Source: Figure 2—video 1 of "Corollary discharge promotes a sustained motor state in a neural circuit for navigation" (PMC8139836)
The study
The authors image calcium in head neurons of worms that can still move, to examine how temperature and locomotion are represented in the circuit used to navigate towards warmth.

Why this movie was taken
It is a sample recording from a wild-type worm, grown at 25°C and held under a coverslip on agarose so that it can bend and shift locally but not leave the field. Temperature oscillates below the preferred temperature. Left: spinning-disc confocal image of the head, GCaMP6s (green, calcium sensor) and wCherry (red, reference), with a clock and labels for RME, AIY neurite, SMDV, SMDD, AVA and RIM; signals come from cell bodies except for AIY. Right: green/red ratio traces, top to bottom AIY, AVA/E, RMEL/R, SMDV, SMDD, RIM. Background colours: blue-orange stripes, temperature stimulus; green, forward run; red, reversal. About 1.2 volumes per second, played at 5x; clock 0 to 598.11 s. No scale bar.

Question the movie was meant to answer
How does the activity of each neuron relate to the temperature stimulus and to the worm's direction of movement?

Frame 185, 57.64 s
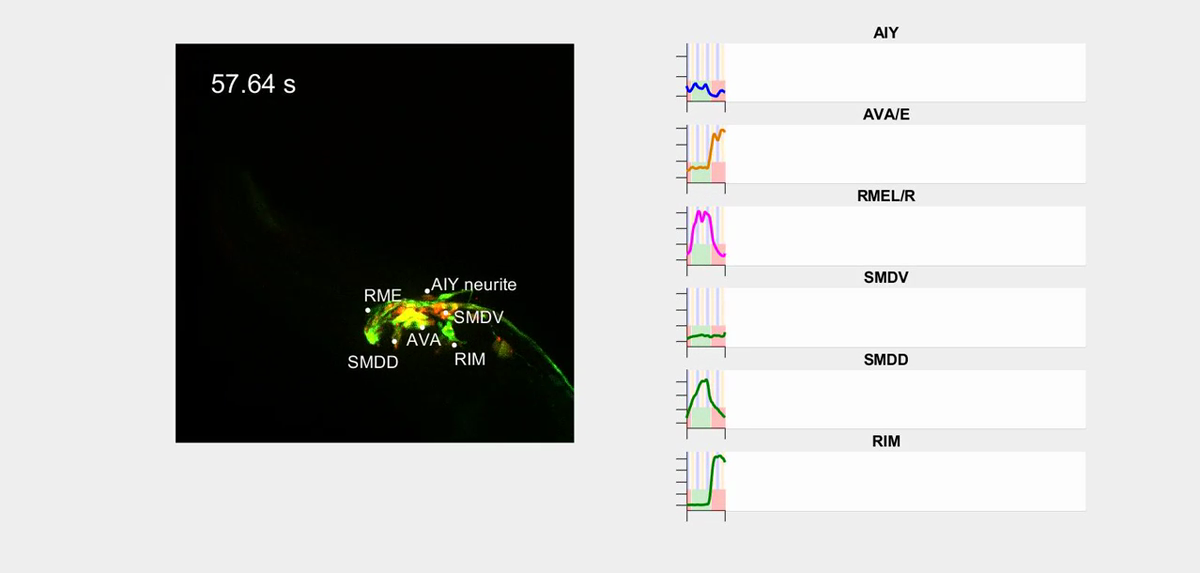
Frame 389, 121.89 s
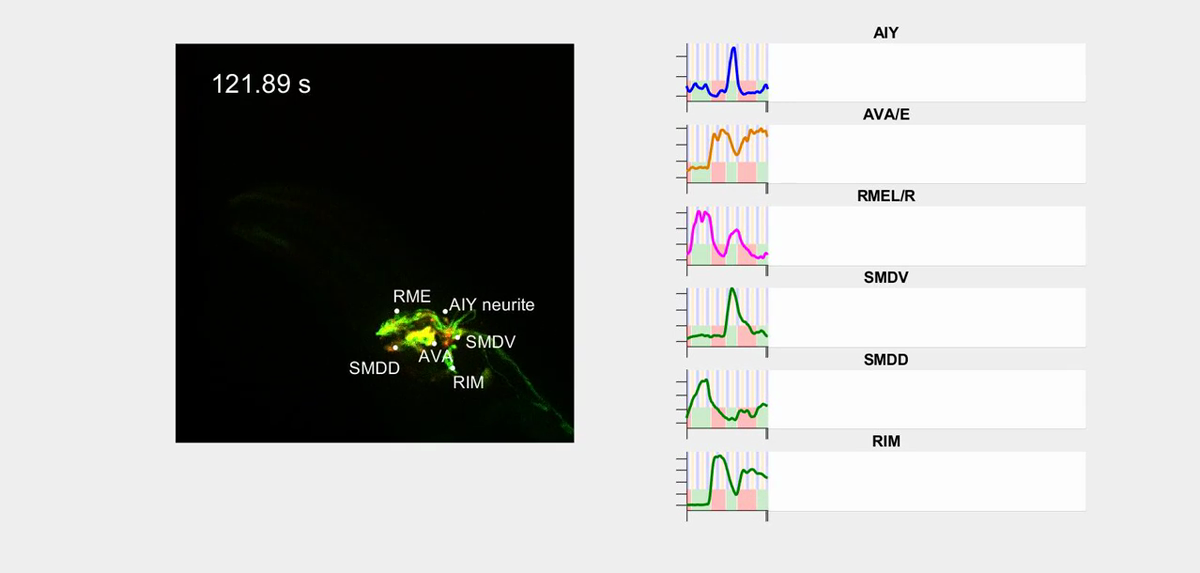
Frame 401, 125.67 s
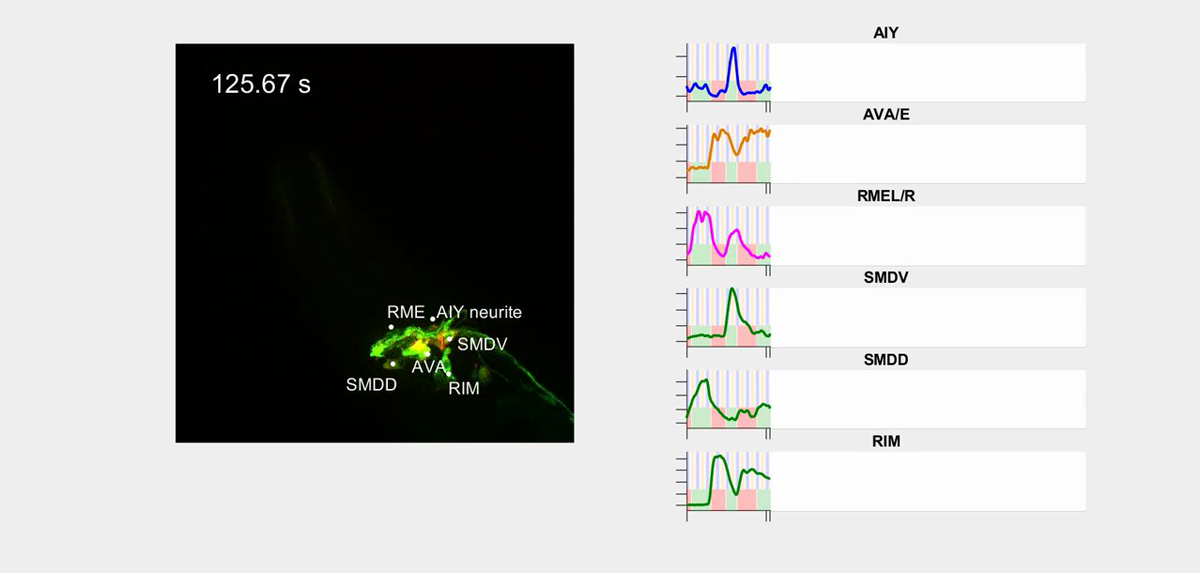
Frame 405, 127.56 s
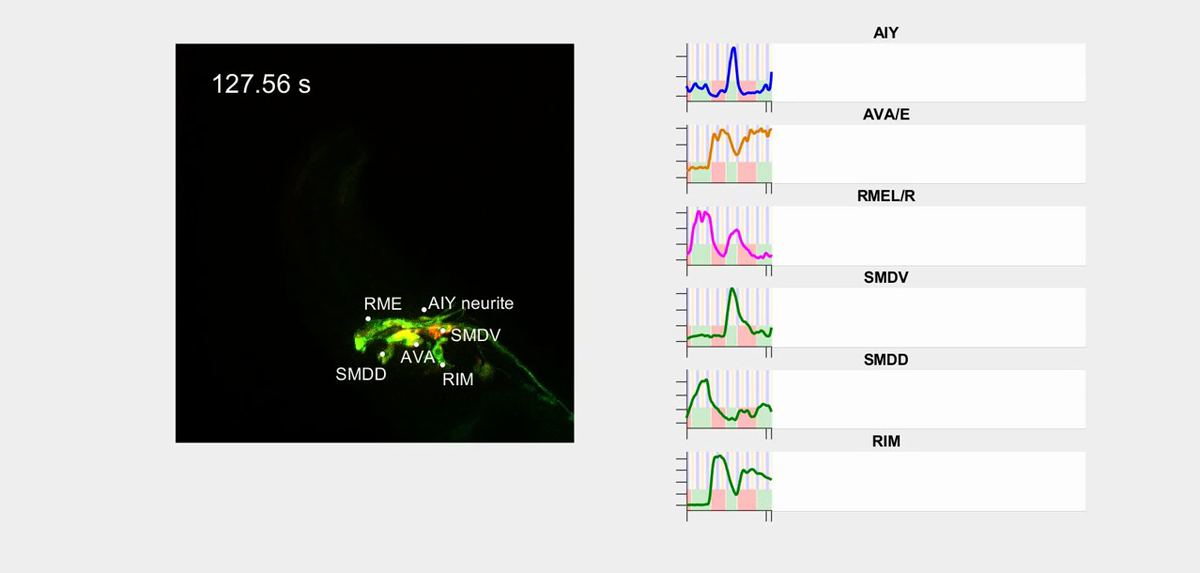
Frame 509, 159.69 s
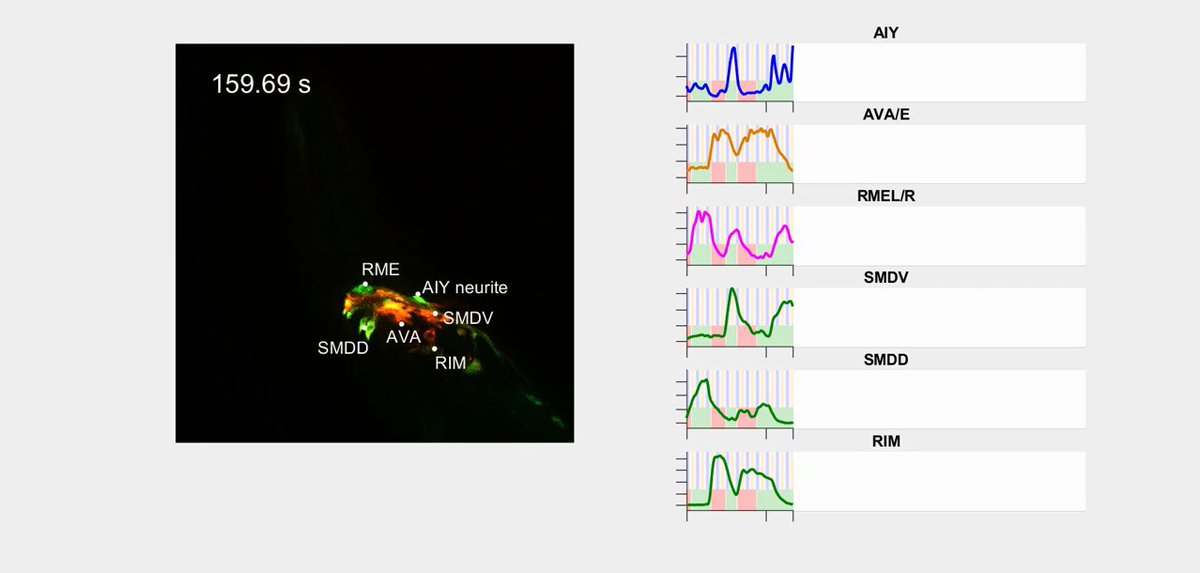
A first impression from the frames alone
Reversal drive switches on just after an SMD peak, on either the dorsal or the ventral side. Seen: SMDD peaks near 28 s and AVA/E with RIM rise from about 32 s. SMDV peaks near 257 s and both rise at about 260 s. SMDV peaks near 347 s and RIM turns up at about 349 s. SMDD peaks near 409 s and RIM turns up at about 410-412 s. SMDD peaks near 594 s and RIM ticks up in the last seconds. SMDV also peaks near 68 s, shortly before reversal resumes at about 76 s. Either SMD class can precede the switch. Some peaks pass without a reversal (about 154, 201 and 472 s), and the reversal scored near 390 s has no large SMD peak. Inference: the end of a strong head bend may open a window in which the reversal circuit can win, so the depth or phase of the bend would gate when a run can end. The alternative is that early reversal activity, hidden by slow calcium, stops SMD first. The notes treat these peaks one at a time and do not draw out the shared order.

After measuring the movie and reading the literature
Head-bending neurons fade as worm reversal neurons start
In one worm a head-bending neuron peaked shortly before five of six switch-ons of a backing-up neuron, but a second forward-movement neuron did so at four of six and the pattern was not above chance at reversals in two other worms, so a head-bend trigger is not supported.

The test that the gating idea needs, reversal probability against measured head bend or SMD manipulation, could not be run. The tests that could be run came out mostly against it.

In this one worm the order is partly there. An SMD peak lies close to 5 of 6 RIM upturns (p<0.001), but to only 5 of 8 scored reversals (p=0.013) and 3 of 6 AVA upturns (p=0.135). The moving tips of the traces put SMD maxima about 1-5 s before RIM turns. At about 350 and 410 s AVA turns much later than RIM. Four peaks have no reversal onset near them, and the reversals at about 390 and 442 s have no near SMD peak.

The printed names need correcting. The soma marked SMDD follows the panel titled SMDV (r=0.94), and the other cell shows the converse less strongly (r=0.60). Figure 2E agrees with the image. Dorsal and ventral in the finding should be exchanged. For Figure 5-video 1 a similar exchange rests on trace shape alone.

Specificity fails. Within forward time SMD and the forward-active neuron RME score the same, 4 of 9 (p about 0.07). Neither other movie is above chance at reversal onset for SMD: 2/11 and 6/11. At 260 s RIM brightens before the SMD soma dims in the image, though elsewhere the image check is uninformative or contaminated. In one immobilised worm four large RIM/AVA rises follow SMD peaks by 9-23 s (by eye), so bending itself seems unnecessary; only two of these fit my 12 s window.

The simplest reading, about 60%, is a state switch: RME and the active SMD class decline as the forward state ends. This is inferred. Measurements against it are that RME is borderline here, SMD stays flat on average across seven reversals at constant temperature, and in the RIM-ablated worm RME precedes 0/11 reversals while 20 of 26 SMD peaks fall outside forward time. Chance in one worm also remains possible.

Kaplan et al. is the nearest opened paper: SMD rhythms nested in the forward state, persisting without movement. Gating of evoked reversals by other turning neurons is known. What is left as new is a post hoc order in one worm. Several figure supplements, including those on run annotation, stayed unopened at the call limit. The practical by-product is the swapped SMD panel titles in this video.

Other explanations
1. Bend depth or SMD phase gates run end (first reader), about 12%. For: 5/6 RIM upturns in this worm, p<0.001; 3/7 in the constant-temperature movie, p=0.06; the 409 s event lacks an RME peak. Against: 5/8 onsets only; peaks at 115, 153, 201 and 473 s pass; 0 of 2 other movies above chance at reversal onsets; same forward-only score for RME; a similar order without bending in 1 immobilised worm argues against bend itself, not against an internal SMD rhythm.
2. Early RIM/AVA activity stops SMD, about 13% as sole cause. For: RIM rises at 263.1 s before the SMD soma drops in the image. Against: disc may include neighbours; plotted SMD decline starts at about 262 s, together with RIM; immobilised SMD peaks lead by 9-23 s.
3. Chance in one worm with windows chosen after seeing the data, about 12%. For: forward-only p=0.067 and no repeat. Against: RIM upturns 5/6, p<0.001.
4. Display or smoothing artefact alone, about 3%: image signal follows the traces (SMD 0.94, RIM 0.90).

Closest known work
Nearest opened: PMC7014571 Kaplan 2020 (passages). Same: SMD oscillations are nested within the forward command state and persist without movement. Differs: times head casts to crawling phase, not reversal onset to SMD peak.
PMC10617738 (passages). Same: turning gates reversal. Differs: SAA, RIV and/or SMB rather than SMD; evoked reversals during turns.
PMC13661047 (passages). Same: AVA, RME, SMDD and SMDV motor clusters, AVA/RME and SMDD/SMDV anticorrelated. Differs: no onset order in the passages.
PMC8139836, source (passages and figures): see above.
PMC8570696, PMC6325537, PMC11460506: abstracts or openings only, not opened.
Left as new: a post hoc SMD-peak-to-RIM order in one worm, without shown specificity. Nine searches of the open subset found no paper locking spontaneous reversals to SMD peaks.

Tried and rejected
Circular-shift nulls in three movies; forward onset as control event (SMD 1/9, 0/11, 3/11); RME as control neuron; forward-only null. Tracking from label dots worked best for the cell marked SMDD (r=0.94) and RIM (r=0.90, but lost in 137 of 476 frames), moderately for SMDV (0.60), RME (0.57) and AVA (0.52); it failed in the other movies. Head curvature not measured. No head bend, optogenetic or RIM/tyramine test is possible from these files; the RIM-ablated movie shows no SMD locking, but SMD peaks there are too frequent to be informative.

